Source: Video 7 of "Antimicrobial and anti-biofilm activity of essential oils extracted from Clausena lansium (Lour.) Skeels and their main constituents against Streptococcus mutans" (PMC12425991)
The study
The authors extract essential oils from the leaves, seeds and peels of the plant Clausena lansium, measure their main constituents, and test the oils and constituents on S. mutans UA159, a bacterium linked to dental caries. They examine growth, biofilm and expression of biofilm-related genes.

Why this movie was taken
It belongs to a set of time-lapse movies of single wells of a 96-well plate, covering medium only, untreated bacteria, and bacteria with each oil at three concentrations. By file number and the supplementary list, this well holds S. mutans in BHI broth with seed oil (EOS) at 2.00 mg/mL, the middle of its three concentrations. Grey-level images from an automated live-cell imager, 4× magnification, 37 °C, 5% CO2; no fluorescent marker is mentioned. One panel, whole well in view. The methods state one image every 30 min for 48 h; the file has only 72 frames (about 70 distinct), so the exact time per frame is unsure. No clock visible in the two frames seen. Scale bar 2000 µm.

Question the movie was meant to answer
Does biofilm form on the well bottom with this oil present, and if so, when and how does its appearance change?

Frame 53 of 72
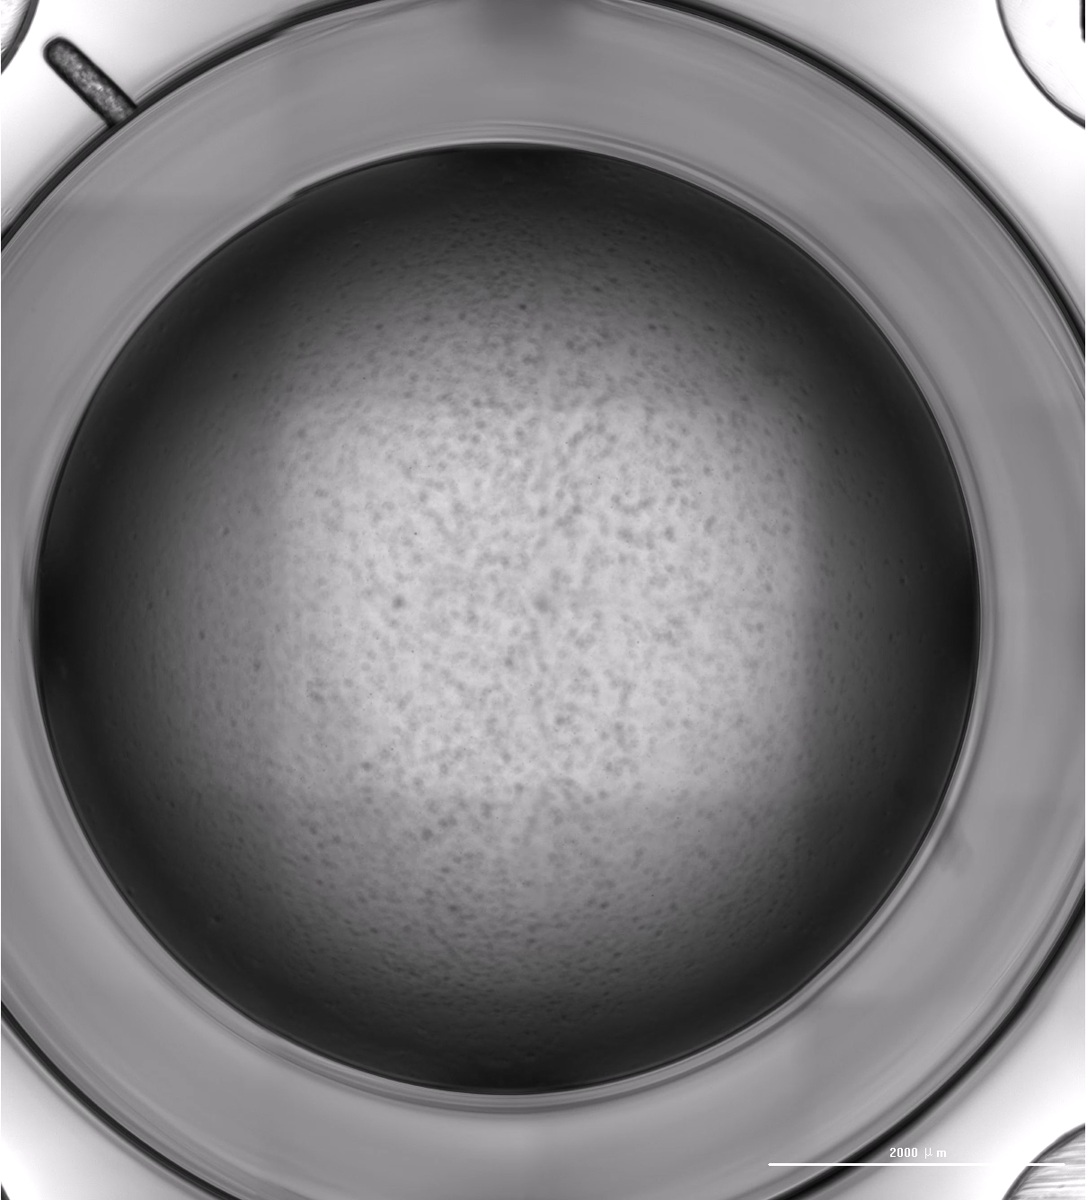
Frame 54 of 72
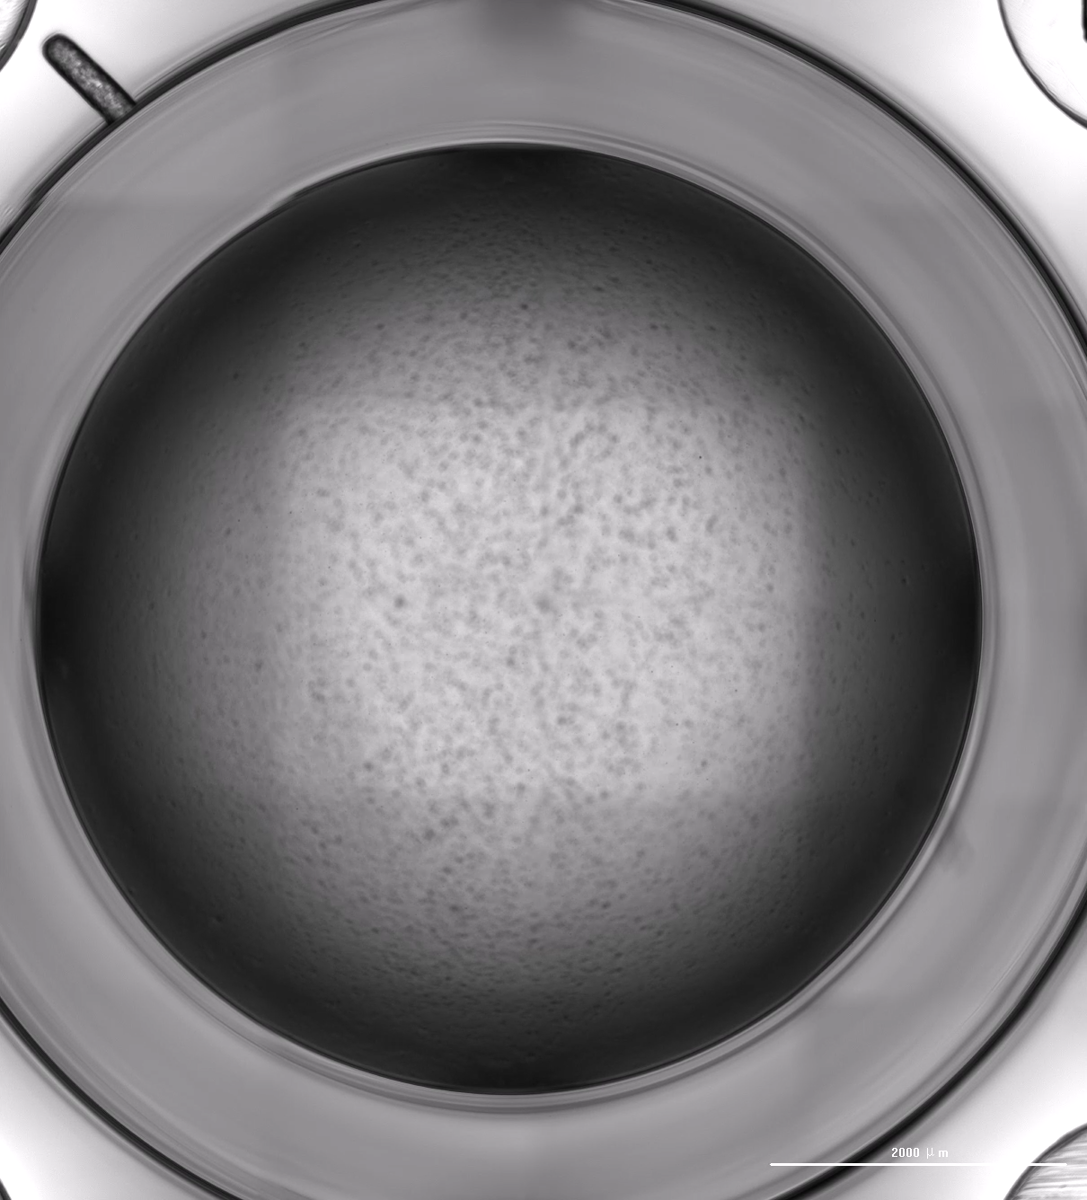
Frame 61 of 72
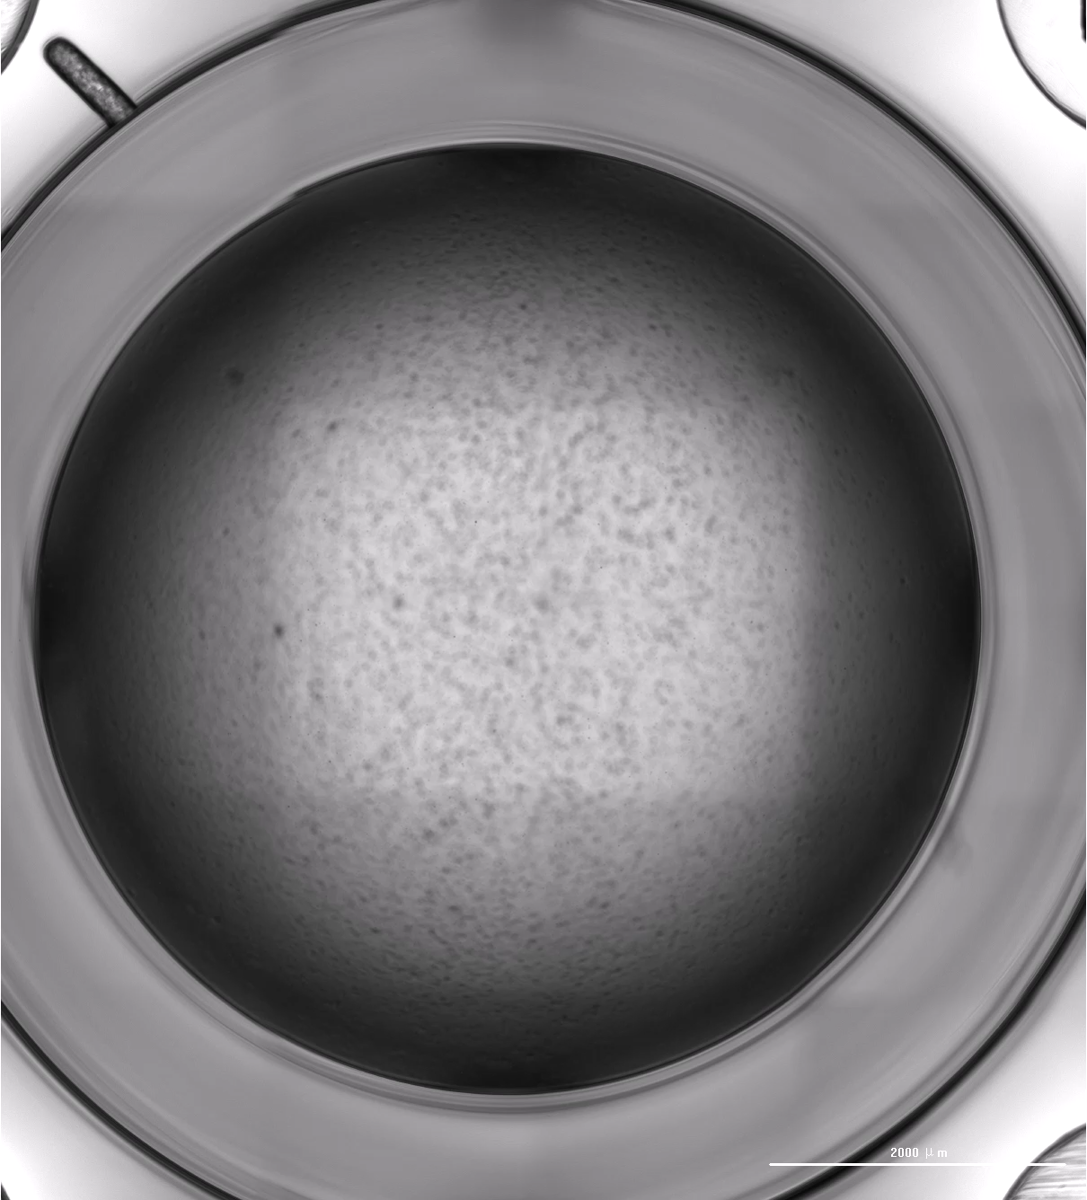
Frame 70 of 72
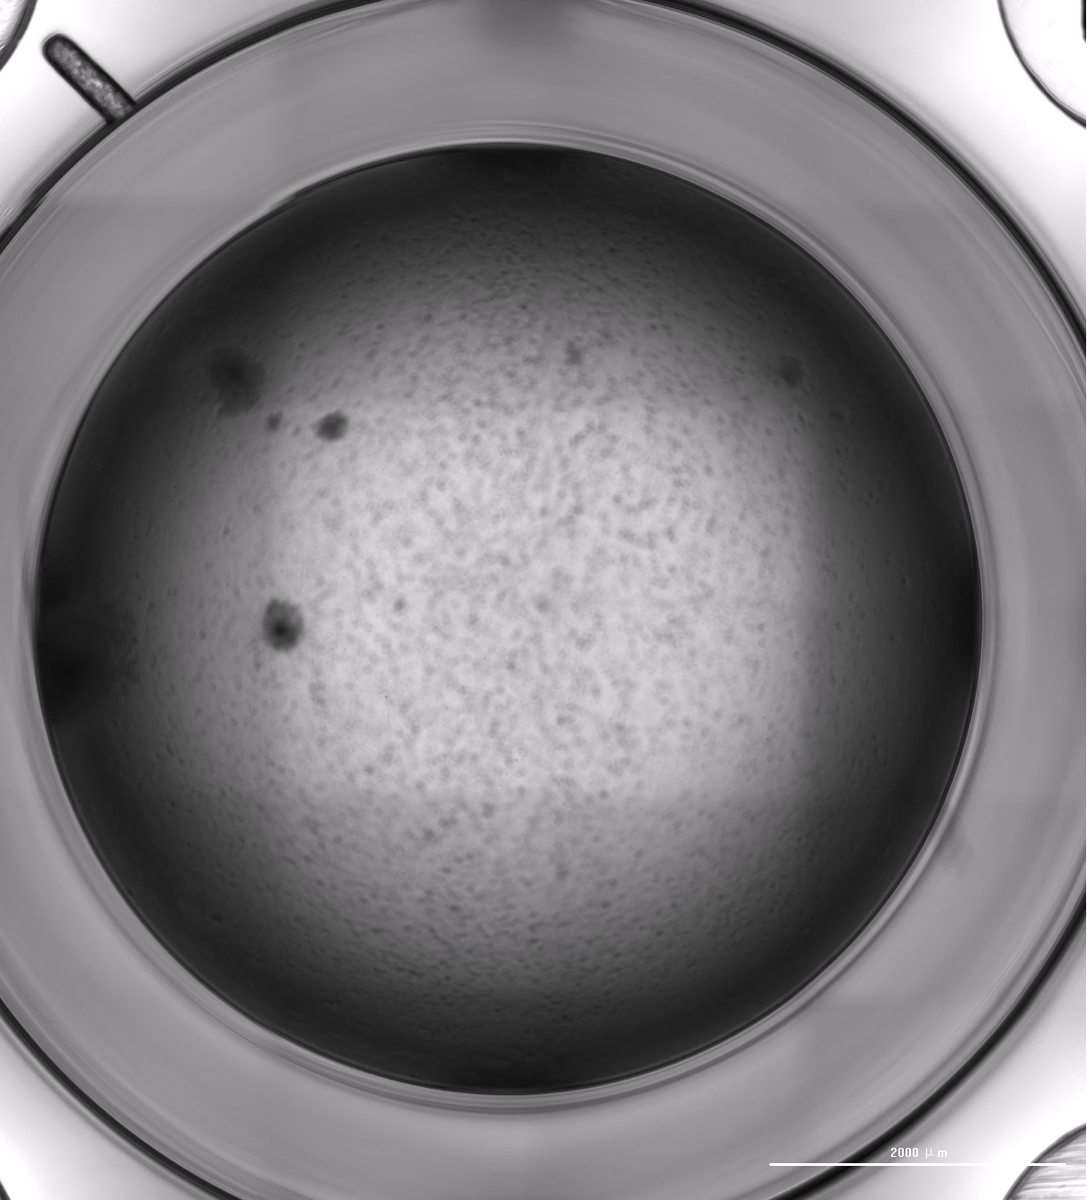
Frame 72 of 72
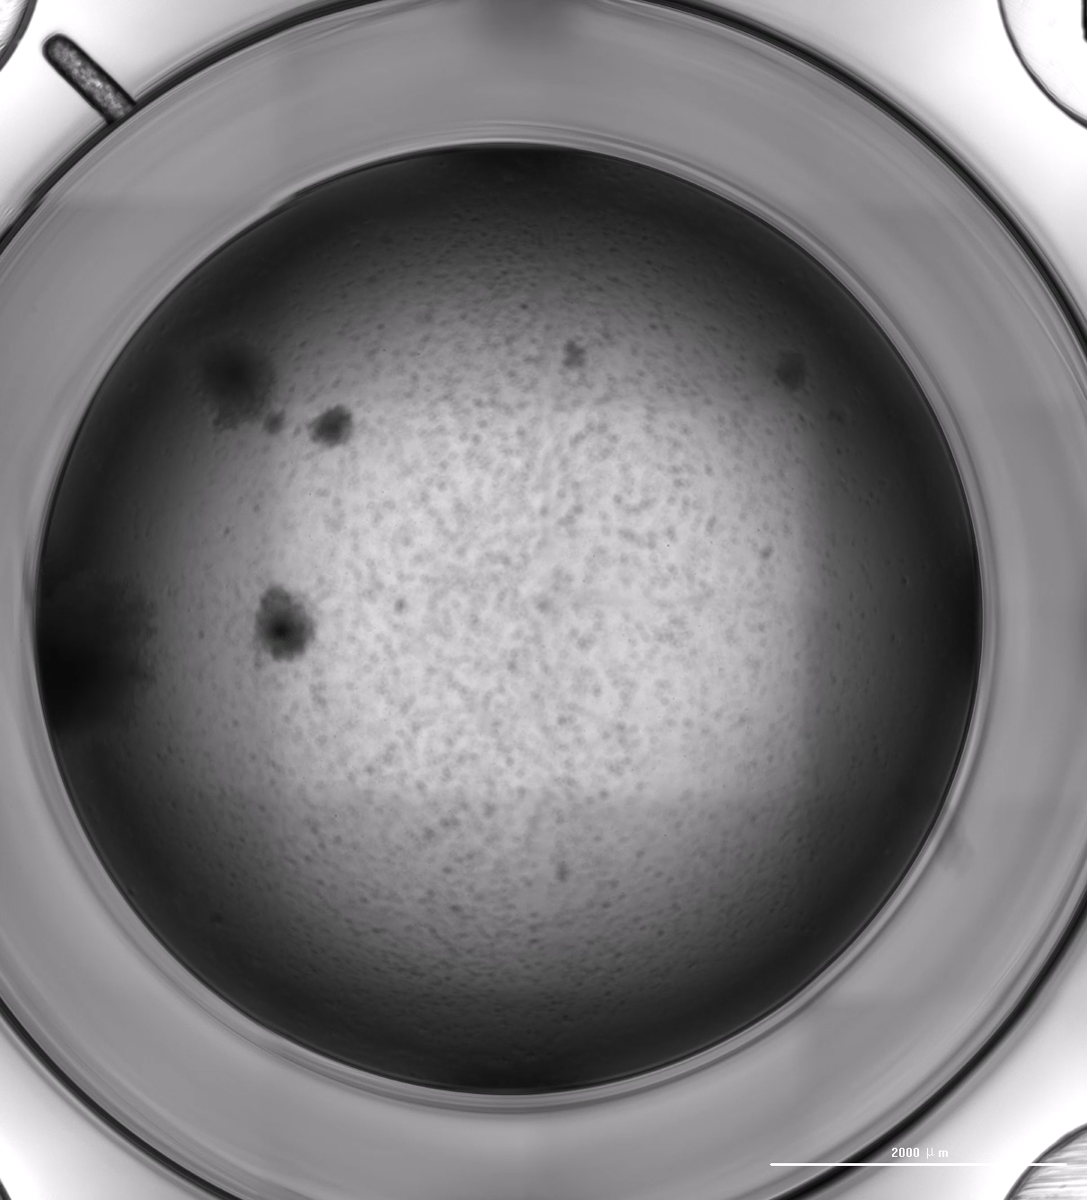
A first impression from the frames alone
Long suppression ends by escape at isolated points rather than recovery of the whole culture. Seen: after a long, nearly static period at the listed inhibitory dose, growth appears at only about eight to ten separate points while the broth between them stays transparent. Inference: extrapolating the proportional expansion of the largest isolated focus back to a cell about 1 µm wide puts its start near frame 38, long before it is visible and long after the untreated well became opaque. That assumes a constant rate and one founder cell; a clump founder would mean a later start. Rare survivors, tolerant variants or local loss of volatile oil could each explain it. If oil had declined everywhere and many cells had survived, more uniform regrowth would be expected. A 24 h endpoint reading could call this well fully inhibited.

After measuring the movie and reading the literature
Late bacterial regrowth from a few isolated spots
In one well dosed with plant oil at the level that stops visible growth for a day, tooth-decay bacteria grew again after about a day and a half, and only at roughly nine to twelve separate spots, while the fine deposit between them did not visibly grow.

What could not be tested comes first: there are no viable counts, no single-cell view and one well per condition, so the cause of regrowth is open.

What is seen is firm. In the Streptococcus mutans well at the listed inhibitory dose of seed oil, the inner three quarters of the radius holds no growing body through frame 57, then 3, 5, 7 and 9 at frames 63, 67, 70 and 72. The same measurement finds none there in the blank or at twice the dose. Three larger bodies nearer the wall are accepted by eye. Automatic rim counts are worthless: including the rim, the blank gives 15 hits and the 4 mg/mL well 32, from edge shading. Nine to twelve is therefore the fair count. Radius doubles about every 4-5 frames. By Figure 2, foci become visible at roughly 34-46 h (inference).

The first reader's 'nearly static, transparent' phase needs correcting. Fine specks accumulate until about frame 30 and only then stay put. They may be settled cells or aggregates. They do not visibly grow while the foci do.

Focal regrowth repeats in both other sub-bactericidal oil wells opened, and the half-dose seed-oil well regrows earlier and at many more places before turning opaque. Untreated bacteria make the whole well opaque within about 7-12 frames.

The best explanation is ordinary: a few cells remain able to grow at the MIC and resume late. The authors' own assay implies this, since they read MIC by eye at 16-24 h and needed twice that dose to kill. Falling oil may permit it. That the rest of the culture is dead is not shown; the movie stops about 10 h after foci are plain, and the half-dose well finally becomes opaque. Focus sites were not darker beforehand, which excludes only large founder clumps. The founder date of frame 38 is not secure: estimates span 23-42.

Seed-oil foci expand at similar rates at both doses (medians 4.3 and 4.0 frames, n=5 and 27), but peel-oil foci take 9.5 frames (n=41), which speaks against a general rule that dose sets only the number of founders.

Figure 2 prints these foci and the text says 'greatly delayed' without counting or discussing them. Delayed regrowth of S. mutans survivors and all-or-none growth of single E. coli cells near inhibition are published. What remains new is a count and timing in one well: a reminder that a one-day MIC reading can stop before regrowth.

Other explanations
1. Oil loss with many live cells everywhere, the foci being only the earliest of a broad lag distribution: 0.15. Against: carpet shows no growth through frame 72. For: movie ends early; half-dose well ends opaque. Needed test: viable counts, oil measurement; cannot be run here.
2. Founders are surviving clumps or oil-poor spots: 0.15, overlaps the best explanation. Tested: focus sites were not darker beforehand than other sites at equal radius (percentiles 0.13-0.76, 8 foci, three windows). Clumps below about 7 um remain possible.
3. Resistant variants: 0.1, overlaps; untested, needs isolates.
4. Oil droplets or precipitate: below 0.05. At 4 mg/mL 0 interior foci; at 1 mg/mL more, which merge into an opaque well. Caveat: there is no oil-without-bacteria well in the set.
5. Contamination: below 0.05; dose-ordered and blank interior clear (0), but no identification was done.
6. Imaging artefact: below 0.02 for interior foci. For weak rim sites J, K, L it cannot be excluded, because the same detector gives 15 and 32 hits including the rim in blank and 4 mg/mL wells.

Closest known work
Nearest opened: PMC6985435 (passages): S. mutans survivors of a quaternary ammonium regrow after a lag over the first 24 h and recover by 72-96 h. Same species and late regrowth; differs in agent, studied as recovery of pre-treated persisters, bulk rather than focal readout.
PMC7039976 (opened, passages): E. coli with cefotaxime in droplets; growth near inhibition is all-or-none per cell, with fewer cells growing as dose rises. Same principle; other organism and drug.
PMC12024878 (opened, passages): terpene-rich oil blend lengthens lag below MIC; bulk absorbance to 24 h; no S. mutans, no foci.
PMC12425991 (source, opened): same foci in Figure 2, undescribed.
PMC7431077, PMC9065960: search openings only; single-cell establishment under antibiotic is probabilistic.
Left as new: only the count, timing and growth rate of focal regrowth of S. mutans at an essential oil's MIC. None found in 8 searches of the open-access part.

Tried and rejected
Founder date at frame 38: not secure (23-42). Dark clump at focus sites beforehand: no support. Edge clustering: radial test p = 0.47 with 12 sites, low power. Late clearing of broth: same brightening in negative wells. First automatic count gave up to 15 false regions in the 4 mg/mL well and early false areas in Video 10; replaced by background-subtracted interior counts. Rim counts rejected for all wells. Dose-independent colony rate as a general rule: rejected, peel oil is about twice as slow. Integrated density of wall focus A: unusable. Rate comparison with the untreated well: not used, its darkening may include settling. A check returned no output and was redone as checks.

